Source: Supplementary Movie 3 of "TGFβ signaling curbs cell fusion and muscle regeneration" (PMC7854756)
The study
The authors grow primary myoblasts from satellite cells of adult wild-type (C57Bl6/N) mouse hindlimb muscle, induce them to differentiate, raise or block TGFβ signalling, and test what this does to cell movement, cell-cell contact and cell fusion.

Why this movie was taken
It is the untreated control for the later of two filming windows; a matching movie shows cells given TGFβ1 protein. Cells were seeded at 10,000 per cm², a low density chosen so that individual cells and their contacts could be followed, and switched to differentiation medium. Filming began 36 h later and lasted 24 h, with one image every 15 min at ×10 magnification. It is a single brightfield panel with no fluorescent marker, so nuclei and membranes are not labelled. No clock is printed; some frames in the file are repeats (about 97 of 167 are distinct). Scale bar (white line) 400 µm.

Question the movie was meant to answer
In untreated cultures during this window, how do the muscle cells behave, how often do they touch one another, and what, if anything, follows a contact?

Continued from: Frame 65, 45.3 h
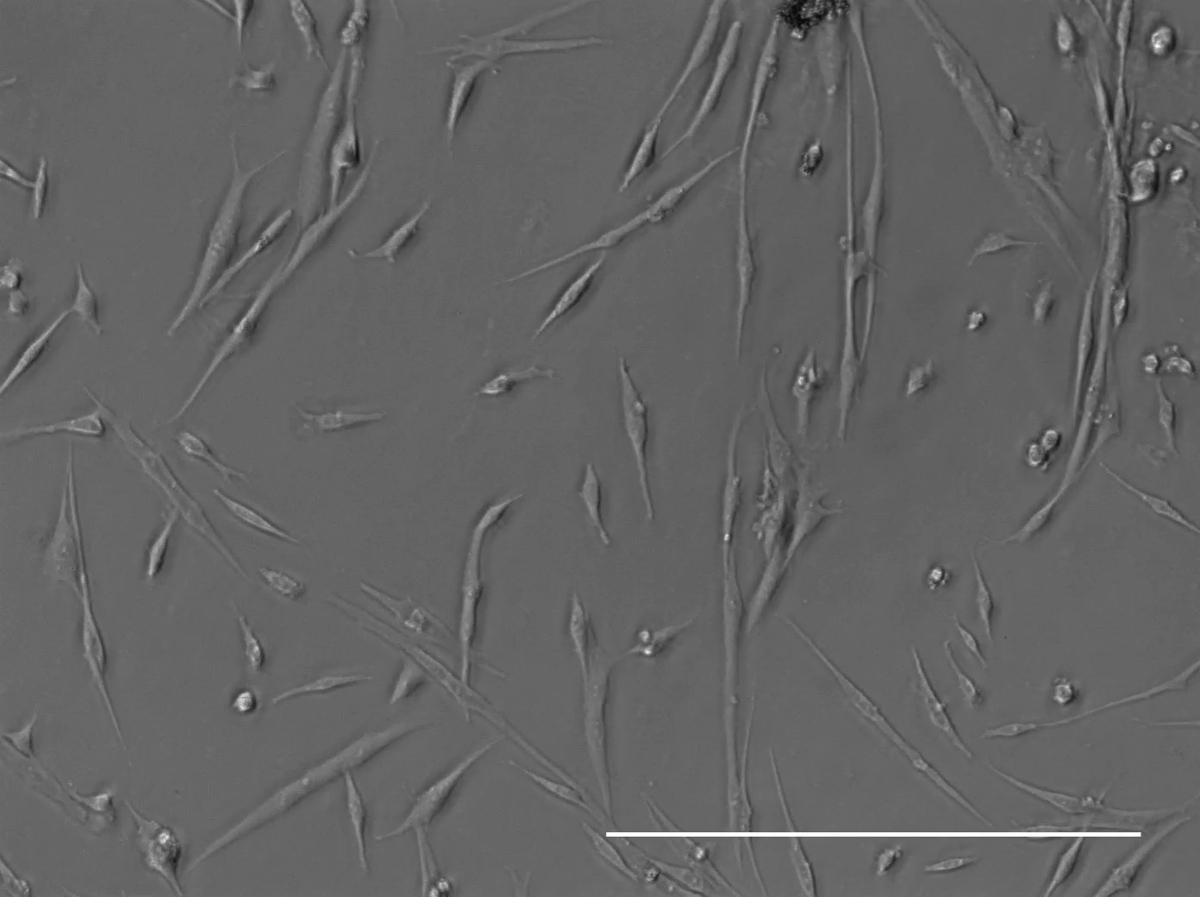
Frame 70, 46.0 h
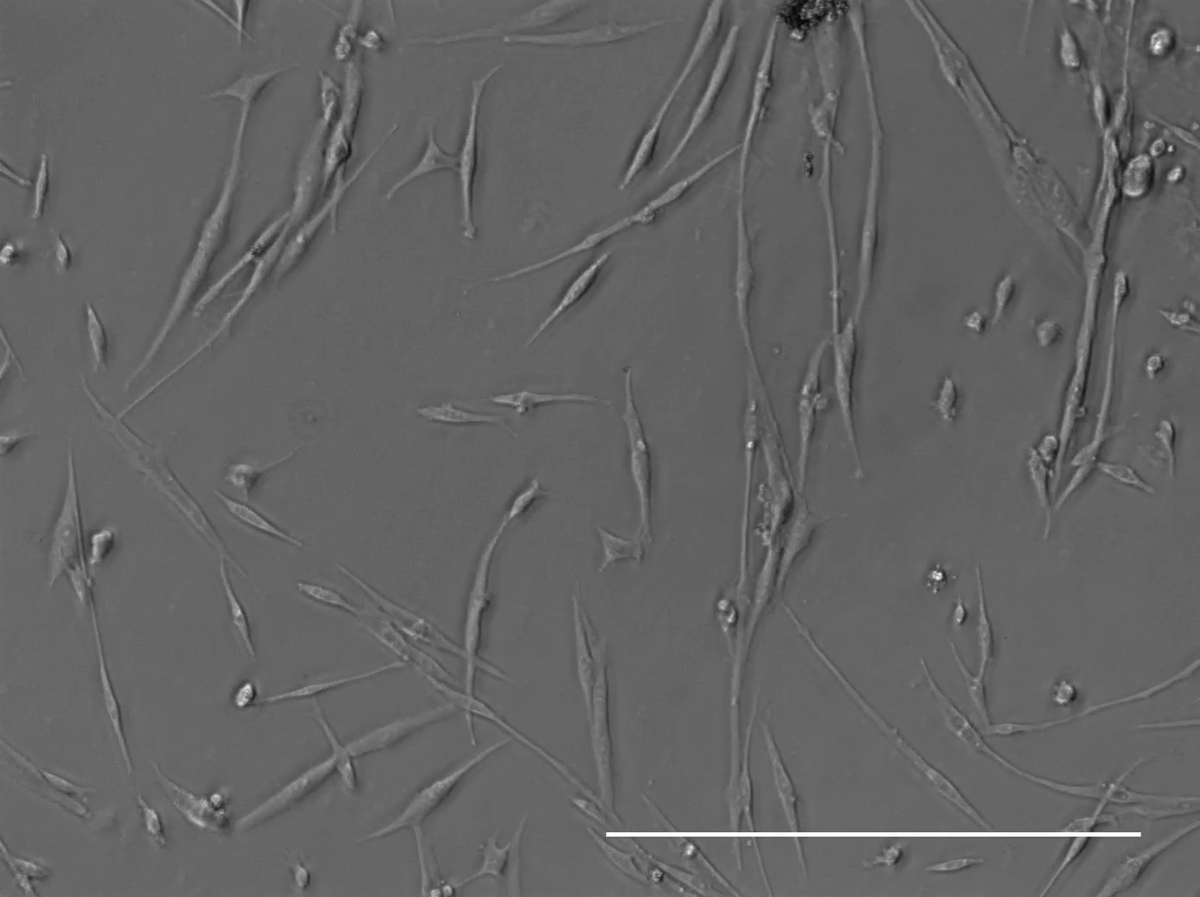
The myocytes make new links between groups, and one tip contact now holds under probable traction. On the left, a spindle extends its tip onto the flank of the flat diagonal cell by 45.6 h. Its body then shifts back toward its own group, drawing the process out thin, yet the tip stays in place to 46.0 h, probably anchored by adhesion. A small cell meeting that same flat cell instead rounds up on its flank, leaves by 45.7 h and reaches a triangular neighbour by 46.0 h.

Near the centre, a long spindle extends downward to join the clustered cells, forming a linked strand over 500 µm long. The presumed myotube's broadened lower end abuts the neighbouring chain.

None of this shows fusion. A small spindle crosses the large cell near the bottom edge with both outlines clear. The earlier bent outline now has a neck below its upper swelling, which favours two linked cells and weakens that candidate.

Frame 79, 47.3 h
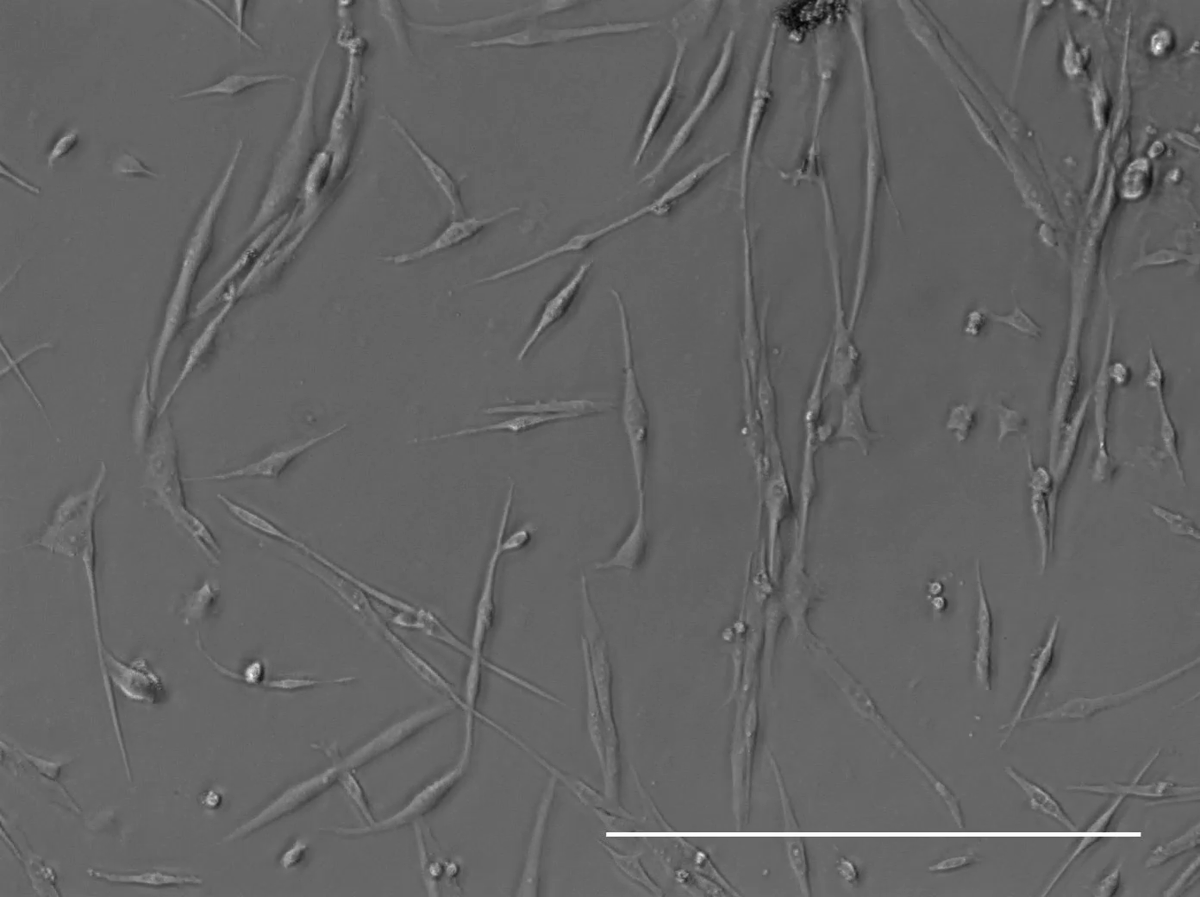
The myocytes settle one open question against fusion. The bent outline near the centre comes apart: its upper swelling swings aside and by 47.3 h is a compact cell on the flank, while the spindle extends its own tip past it. That candidate was therefore two adhering cells. The same spindle's lower end meets a neighbouring spindle by about 46.8 h, and by 47.3 h the two follow one smooth curve with a narrow neck between swellings, again favouring end-to-end alignment.

On the left, the junction with the flat cell survives. A small cell moves into it by 46.8 h as the flat cell shortens and broadens, probably contracting against still-adherent spindle tips. At its other end, one small cell stays aligned while another touches near 46.8 h and has pulled away by 47.3 h.

Elsewhere, a spindle beside a rounded cell withdraws its long process from the clustered group by 47.1 h, while another small spindle links to that group end to end. Contacts remain frequent and mostly reversible, without convincing fusion.

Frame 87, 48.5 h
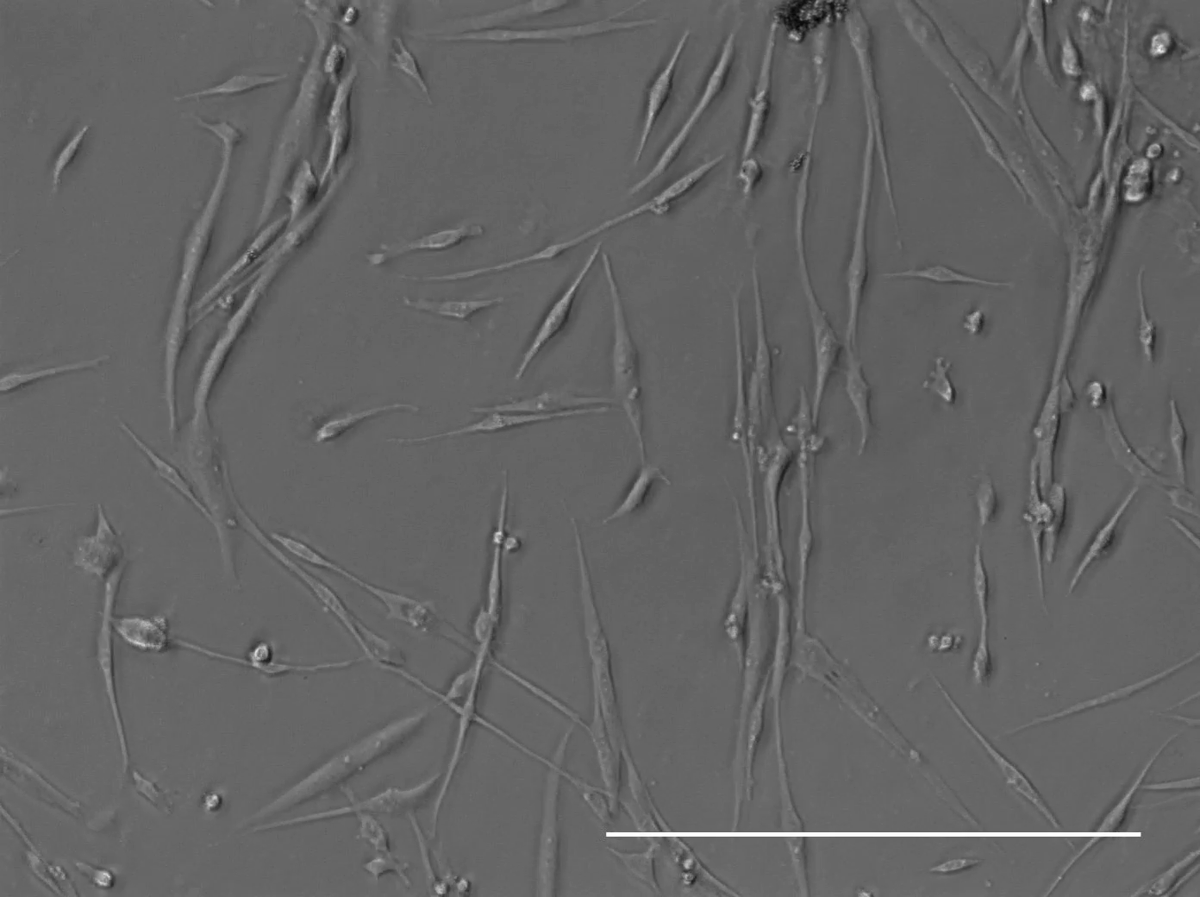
The myocytes undo several long composite outlines, showing again that end-to-end continuity can be adhesion alone. Near the centre, the smooth curve noted at 47.3 h separates: by 48.5 h the upright spindle has a straight tip of its own, and its former partner lies across the bottom beside the large cell. A nearby spindle likewise releases a small cell from its lower end. Two cells above pile into a flattened cluster at 48.1 h, then emerge as two spindles. The long strand below the dark clump also breaks, probably as traction overcomes its tip junctions.

On the left, adhesion gains. A diagonal spindle extends its tip to the flat cell, while a small cell settles alongside. A small cell appears absorbed by the horizontal spindle at 47.8 h, but one nearby at 48.1 h moves on to the upright spindle, suggesting transfer rather than fusion. That horizontal spindle then bridges a compact neighbour and the diagonal strand.

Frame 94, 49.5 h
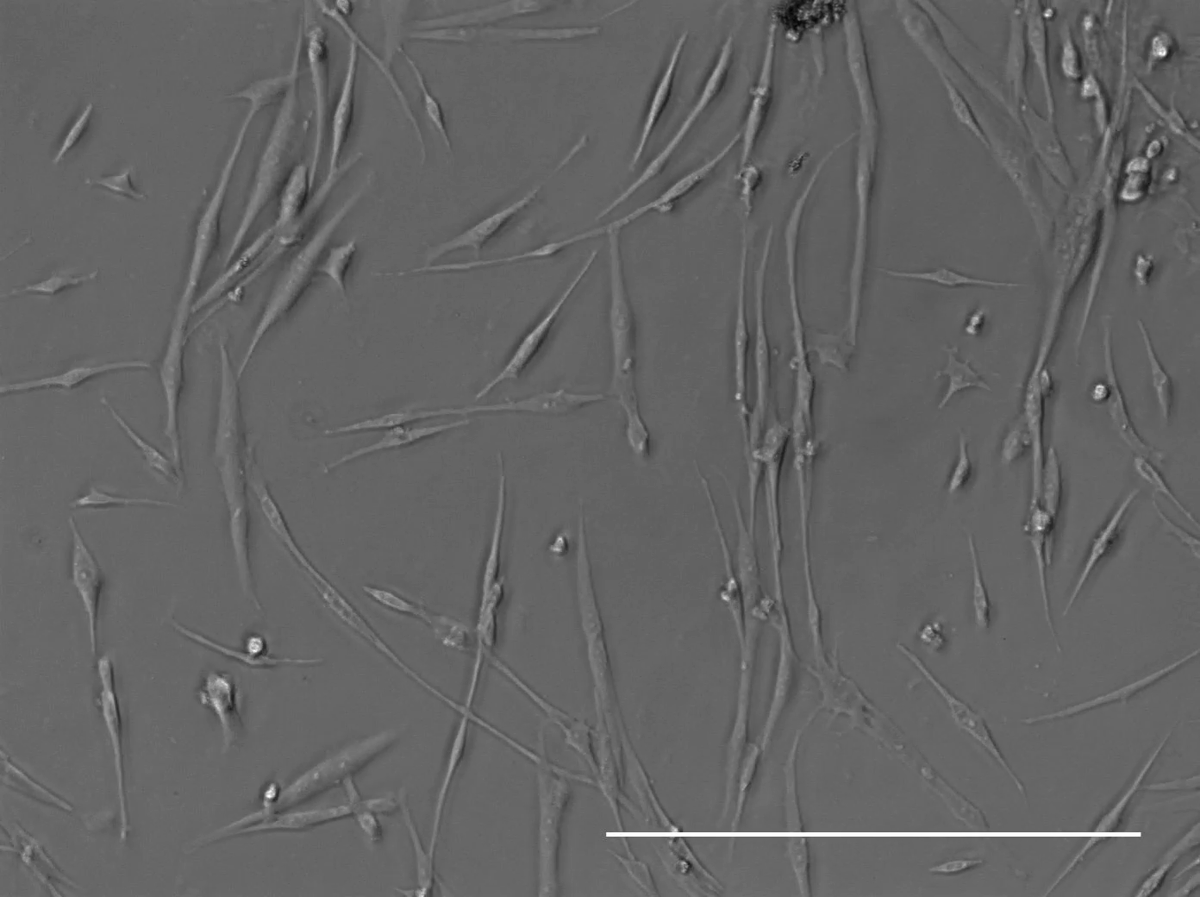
The myocytes lose most of the adhesion gained on the left, so even junctions that held under probable traction remain reversible. The spindle above the flat cell draws its body back toward its own group while the flat cell narrows and extends an upper tip. By 49.5 h they are two tapered cells with tips barely overlapping, so their continuity was adhesion. The diagonal spindle also leaves the flat cell, shifting to another spindle's tip. The horizontal bridge fails at one end by 48.8 h and is free of its compact neighbour by 49.5 h.

One pair behaves differently. To the right of the upright spindle, two broad spindles lie pressed side by side, each with nuclei visible. The dark seam between them still ran along much of their length at 48.3 h; it closes from the top downward and only its lower part is left by 49.5 h. Their membranes may be merging, but the left-hand cell withdrawing its upper process past its partner would look the same.

New pairs form meanwhile. The spread cell above the upright spindle becomes a spindle, aligned nearly tip to tip with it. In mid-field, a migrating cell joins a horizontal cell end to end by 49.1 h. Another settles at a spindle's lower end, where a persisting neck favours alignment.

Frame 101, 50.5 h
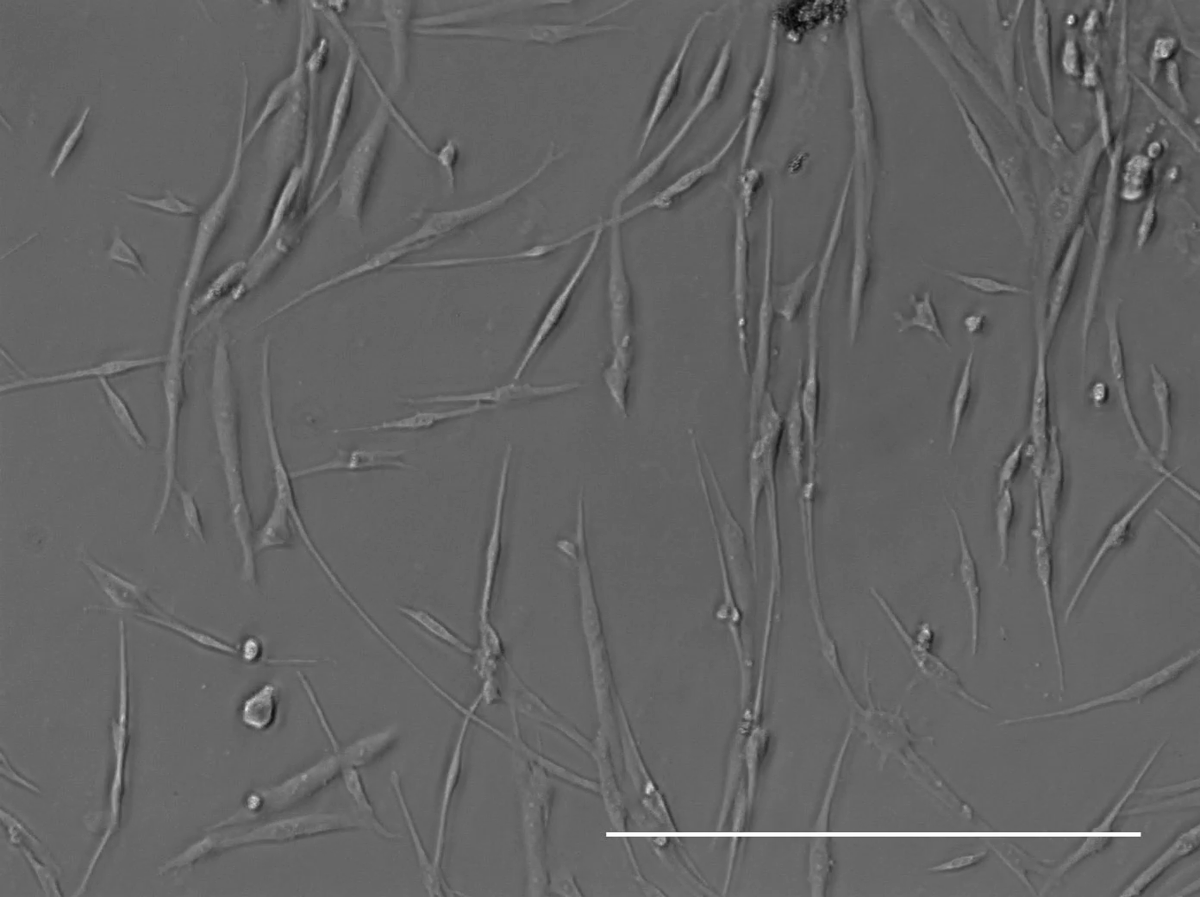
The myocytes exchange partners again while two fusion candidates stand out. The side-by-side pair to the right of the upright spindle shows no seam by 50.0 h: one smooth outline holds a row of nuclei to 50.5 h. It may now be one cell, though two cells drawn end to end cannot be excluded.

On the left, two spindles joined tip to tip part as the upper one flattens at 49.8 h; it then re-elongates and by 50.3 h meets the slender cell beside it, so adhesion follows whichever way a cell repolarises.

The diagonal strand looks intact but is rebuilt: its lower swelling travels up to the other by 50.3 h and spreads as a triangle against the flat cell, leaving a long thin process behind. A cell leaving the horizontal pair now touches this strand with its tip.

Above, a short spindle becomes a cell about 250 µm long. A small cell near its lower end at 49.8 h is no longer separately outlined at 50.3 h. Fusion is possible, but end-to-end alignment or departure between images is equally plausible.

The earlier terminal swelling keeps its neck, favouring adhesion. Near the bottom edge, a cell rounds up by 49.8 h without dividing yet, while a small neighbour elongates across the large cell, still traceable.

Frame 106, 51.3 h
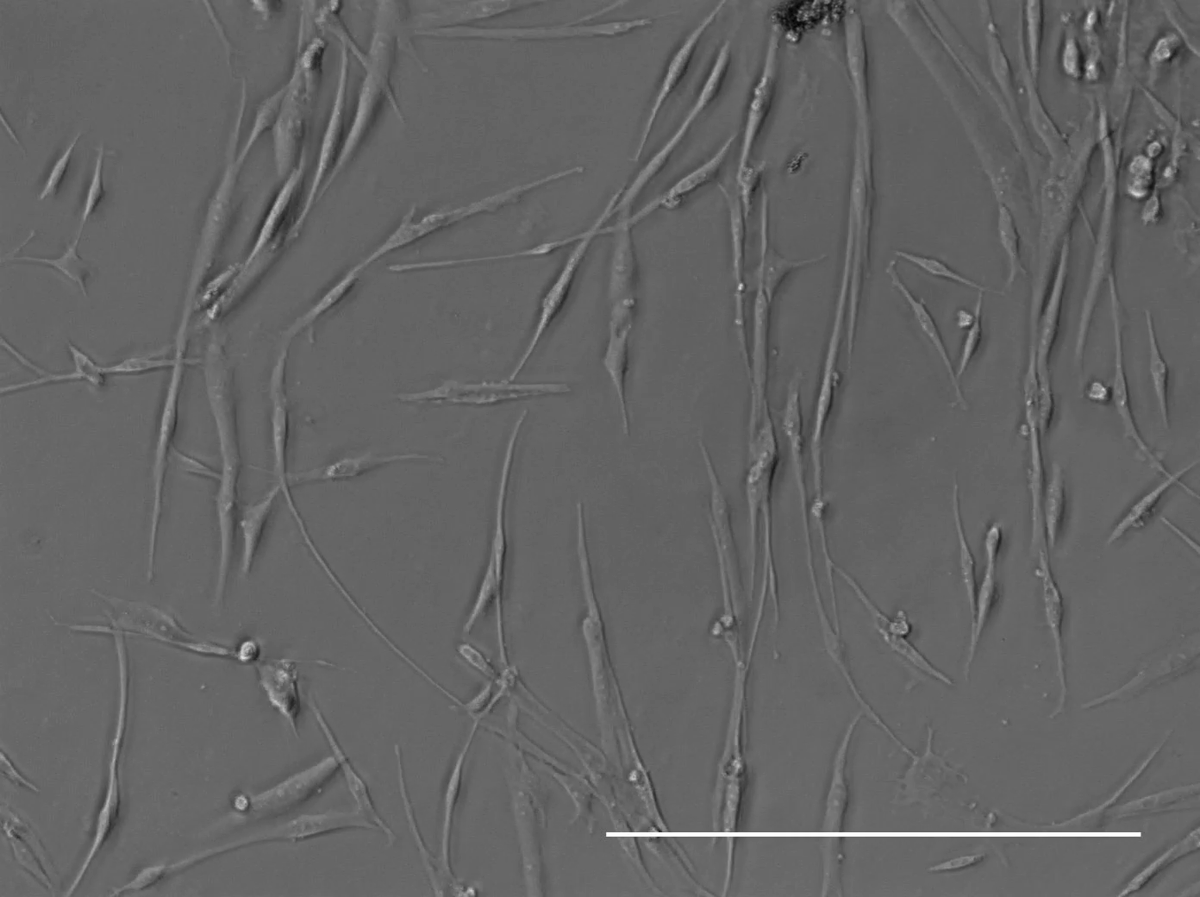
The myocytes produce two brief-contact fusion candidates while an older one comes apart. The roughly 250 µm cell noted at 50.5 h meets the long curved spindle tip to tip by 50.8 h. Its outline then resolves into two swellings as the lower one slides away by 51.3 h, so it probably included an aligned neighbour, which weakens that candidate. A small cell reaches its upper flank at 51.0 h and is no longer separate at 51.3 h, leaving only a spur. Fusion is possible, but a cell flattening on the flank would look similar.

In mid-field, one member of the horizontal pair shortens by 50.8 h and is drawn against its partner, giving one broader outline. Faint lengthwise contours favour side-by-side adhesion.

The rounded cell at lower left re-spreads without visible division, so its rounding was probably temporary detachment. On the right, a star-shaped cell elongates into a spindle and meets a neighbour's tip.

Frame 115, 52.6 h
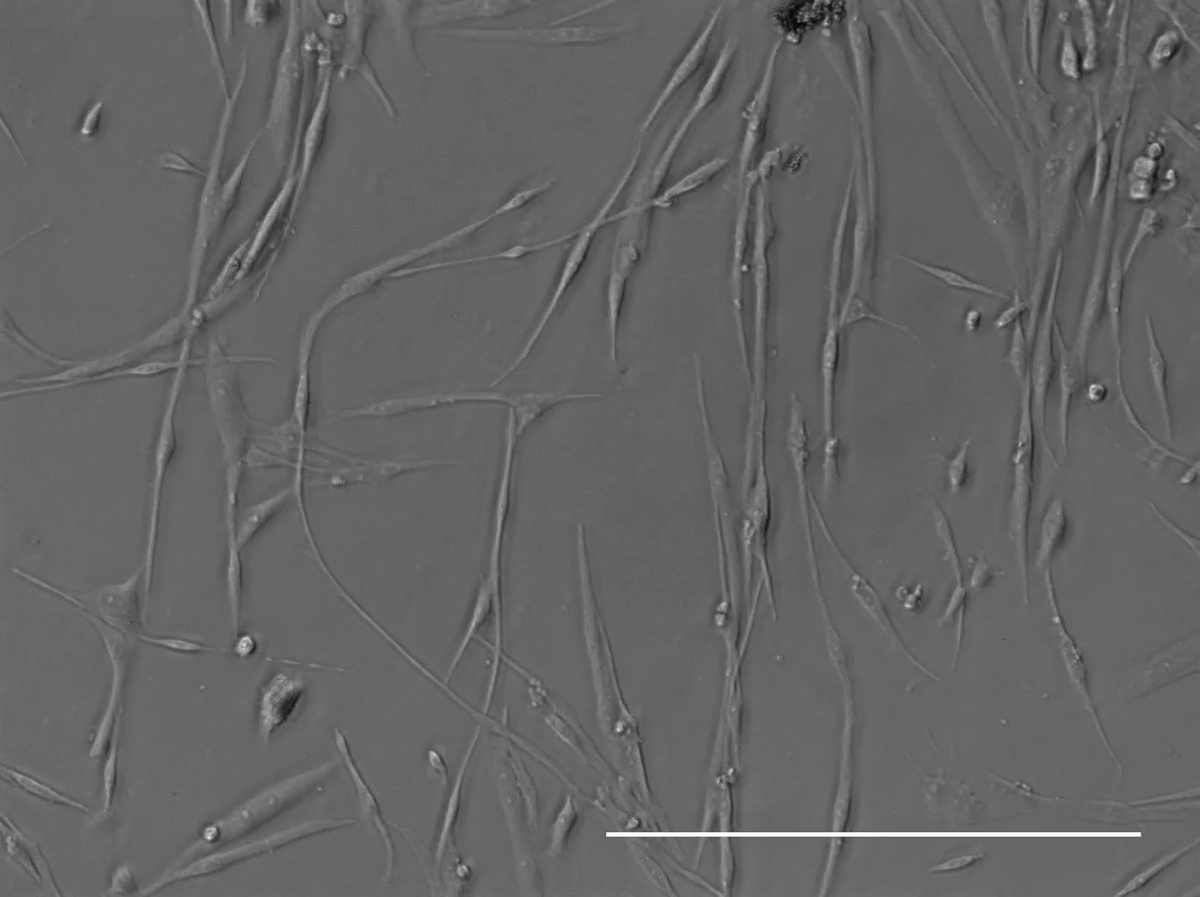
The myocytes extend one network while another disperses. The long curved spindle briefly loses its upper neighbour, which at 51.7 h shows a spread front of its own; they rejoin by 52.0 h, making an arch roughly 650 µm long by 52.6 h. Narrow necks between swellings indicate linked cells. The small cell that seemed absorbed on the upper flank is probably now the swelling at the arch's end, which weakens that candidate.

The horizontal pair also resolves: by 52.0 h one member has probably slid to the end, spreading as a triangle where the upright spindle's tip attaches. That supports side-by-side adhesion. Small cells leave the crossing below this spindle, one rounding free.

On the broad spindle that formed from the side-by-side pair, a blunt-ended body, probably a small cell riding on it, glides down at about 80–100 µm/h until 52.0 h and has no separate outline by 52.3 h. It may have fused or flattened there.

A small cell beside the curved spindle flattens into a thin sheet against the flat cell by 52.3 h. At lower left, a flat cell and a spindle join by 52.0 h without a resolved boundary, a new fusion candidate, though overlap would look similar. The granular cell rounds again, then begins to re-spread undivided.

